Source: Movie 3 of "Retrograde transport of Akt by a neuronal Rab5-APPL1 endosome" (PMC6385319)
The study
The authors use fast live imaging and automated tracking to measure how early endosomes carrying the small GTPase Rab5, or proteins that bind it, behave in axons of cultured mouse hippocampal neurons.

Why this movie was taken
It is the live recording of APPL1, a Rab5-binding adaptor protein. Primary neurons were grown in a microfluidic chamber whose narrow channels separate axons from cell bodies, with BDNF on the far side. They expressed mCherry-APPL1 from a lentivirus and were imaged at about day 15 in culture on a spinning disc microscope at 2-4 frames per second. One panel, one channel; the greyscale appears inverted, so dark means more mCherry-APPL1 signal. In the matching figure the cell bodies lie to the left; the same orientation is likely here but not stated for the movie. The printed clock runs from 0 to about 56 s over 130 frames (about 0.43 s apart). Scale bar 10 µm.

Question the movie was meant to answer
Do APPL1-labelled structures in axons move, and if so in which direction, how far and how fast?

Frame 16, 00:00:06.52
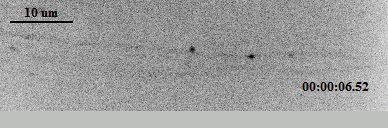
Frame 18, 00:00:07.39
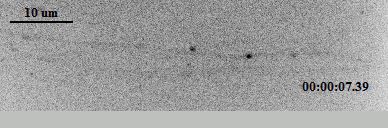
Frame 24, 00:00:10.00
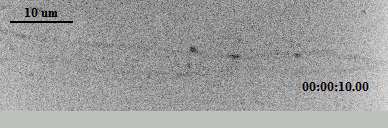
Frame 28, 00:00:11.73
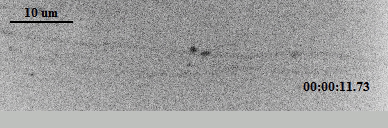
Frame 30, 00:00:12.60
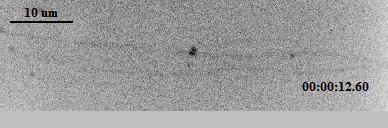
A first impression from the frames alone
The weaker structure moves outward while the carrier is held in its creeping pause, and relaxes after the carrier breaks free. Seen: the weaker structure shifts outward about 1.2 µm, mostly from about 6.5 to 9.6 s. This overlaps the carrier's braking and creeping pause (about 6.5-9.6 s). It turns back at about 11-12 s, after the carrier has restarted, and is near its origin by about 20 s. The central endosome shows no comparable shift. The notes report the excursion but not this timing. Inference: if the carrier is held while dynein pulls somaward, the reaction force would push a movable microtubule toward its plus end, and something attached to that microtubule would move outward. The weaker structure's excursion could therefore be a force readout. Recoil of a membrane or tether stretched during the 3.5-4.8 s encounter is an alternative. Against a general rule, the carrier's later stops are not matched by a similar excursion.

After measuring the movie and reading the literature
Small endosome's brief outward shift, cause unproven
Once in this movie a faint APPL1-labelled spot in an axon slid about 1.4 µm outward and back while a brighter carrier braked and paused nearby; the shift is real, but it did not recur at other carrier stops, so ordinary back-and-forth endosome motion is a likelier cause than a track pushed by the stalled carrier.

The tests that would settle the cause, microtubule marks and dynein inhibition, cannot be run on these data. What follows is one event in one movie.

APPL1 marks early endosomes that travel mostly toward the cell body. Here a bright carrier runs somaward, meets a fainter spot, leaves it, brakes, creeps for about 2.6 s and runs on. The first reader saw the faint spot slide outward meanwhile and suggested that the stalled, dynein-pulled carrier pushes its microtubule backward.

The movement is real. Gaussian fits put the spot at about 288.3 px before the encounter, 289.5 just after, 297.2 at 10.9 s and 288.7 at 20 s: 1.4 µm out and back. Fixed spots and other neurites do not shift comparably, and this spot later moves at most 0.46 µm in ten frames, against 1.14 µm here. Its brightness is unchanged.

The timing is mixed. Outward motion starts at 5.4 or 6.2 s depending on the baseline, before the full stop (7.0 s), but braking begins at about 5.7 s, so the onset does not exclude a force. The reversal at 11.0 s (10.2-11.4) comes about a second after the carrier restarts, whereas a strained elastic track should relax at once. The central endosome, said to be still, moves outward by 0.2 µm and then 0.47 µm in all; it steps while the carrier is fastest and returns only after 43 s.

The coupling does not repeat: 1 of 4 scorable stops in this movie, 0 of 5 in movie 5. These are weak negatives. The later stops here are 20 µm or more away, and the movie 5 spot may be anchored, although two of its stops were 3.6 and 6.7 µm off. One movie 5 spot did shift near a stop, but inward.

Comparable movement without a visibly stalled carrier exists in movie 1: about 1.6 µm out and back, perhaps partly intensity exchange between two spots. Only 1 of 5 other cleanly tracked spots moved this much, so such excursions are not frequent. The source paper gives mean anterograde APPL1 movement of 1.46 µm at 0.33 µm/s, close to this one, and Fig. 3A appears to print the displaced spot without comment. The nearest force measurement opened, PMC4674899, concerns recoil of the tethered cargo itself.

I judge an ordinary excursion most likely (about 60%), an encounter-triggered one possible (20%), microtubule recoil unlikely (10%). Many two-colour encounters, or photobleached microtubule marks, would decide.

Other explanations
1. Microtubule reaction force from a stalled dynein cargo (the reader's idea), about 10%.
For: direction fits a plus-end-out axon; most of the shift falls in the braking and pause; the central endosome also shifts outward slightly; the onset is compatible with braking (6.2 s fit).
Against: no prompt relaxation, the spot stays out about 1 s after restart; the central step comes at peak carrier speed and does not relax at release; later main-movie stops (14.3, 45.2, 51.7 s) give -0.20, +0.06, -0.03 µm; movie 5 spot x = 215, with stops 3.6 and 6.7 µm somaward of it (main-movie distance about 7-8 µm), gives +0.10 and +0.01 µm.
Limits: the later main-movie stops are 20 µm or more from the weak spot and the x = 215 spot may be firmly anchored, so these are weak negatives.

2. The encounter at 3.5-4.8 s set the spot moving (undocking, motor activation, steric push), about 20%. For: quiet before (SD 0.04 µm over 3 s), moving within about 1-2 s of separation. Against: n = 1; no intensity change; the quiet baseline is short, and the same spot wanders more later (SD 0.19 µm).

3. Recoil of a membrane tether, about 3%. Against: a tether would pull the spot somaward and recoil should end at rest, but it goes 1.4 µm beyond rest (inference: overdamped).

4. Axon or cytoskeleton movement unrelated to this carrier, about 6%. For: central spot drifts outward; right-hand texture best matches at 0-3 px outward with correlation about 0.6. Against: the spots relax at different times; other neurites are still.

5. Artefact or noise, about 1%.

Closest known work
PMC6385319 (source, opened): nearest for the behaviour; reports slow bidirectional movement of APPL1 structures with means close to this excursion. Not analysed there: timing relative to a neighbour.

PMC4674899 (opened, passages): nearest for the force idea; tethered retrograde axonal endosomes stall and recoil on dynein detachment, jumps 0.2-1.4 µm. Different: the tethered cargo itself recoils, quickly; no neighbour is displaced.

PMC10645962 (opened, passages): cargoes in COS-7 cells jam and move in tandem. Different: same direction, not axons.

PMC4895713, PMC13680970, PMC4739764 (abstract openings only): early-endosome motility stirs other organelles in a fungus; altered organelle motility affects others in plant cells; motor-driven microtubule sliding in growing Drosophila axons. None shows a neighbour shifting opposite to a stalled cargo.

A remembered paper on microtubules carrying several peroxisomes was searched for and not found: a lead only.

What is left as new: one example of an excursion timed close to a neighbour's encounter and pause, not shown to be causal.

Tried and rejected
First tracking run had wrong start rows, discarded. Block registration crashed, redone as block correlation. Kymograph tracks of faint spots (movie 5 x = 153, 95; movie 1 x = 246, 88, 125, 92) jump or may jump to passing objects and were not used; this leaves movie 1 unscorable for coupling. Movie 5 x = 23 shifted inward by 0.6-0.7 µm around the stop and restart at frames 181-188: a shift near a carrier stop, but in the direction opposite to the recoil prediction; it persists in the kymograph. Supp movie 1 has an out-and-back track of about 2 µm around frames 450-520, but a bright structure is parked in the same axon then and the orientation is not stated, so it is not a clean counterexample. Central outlier at frame 29 is the carrier passing. No formal chance-overlap test was run.

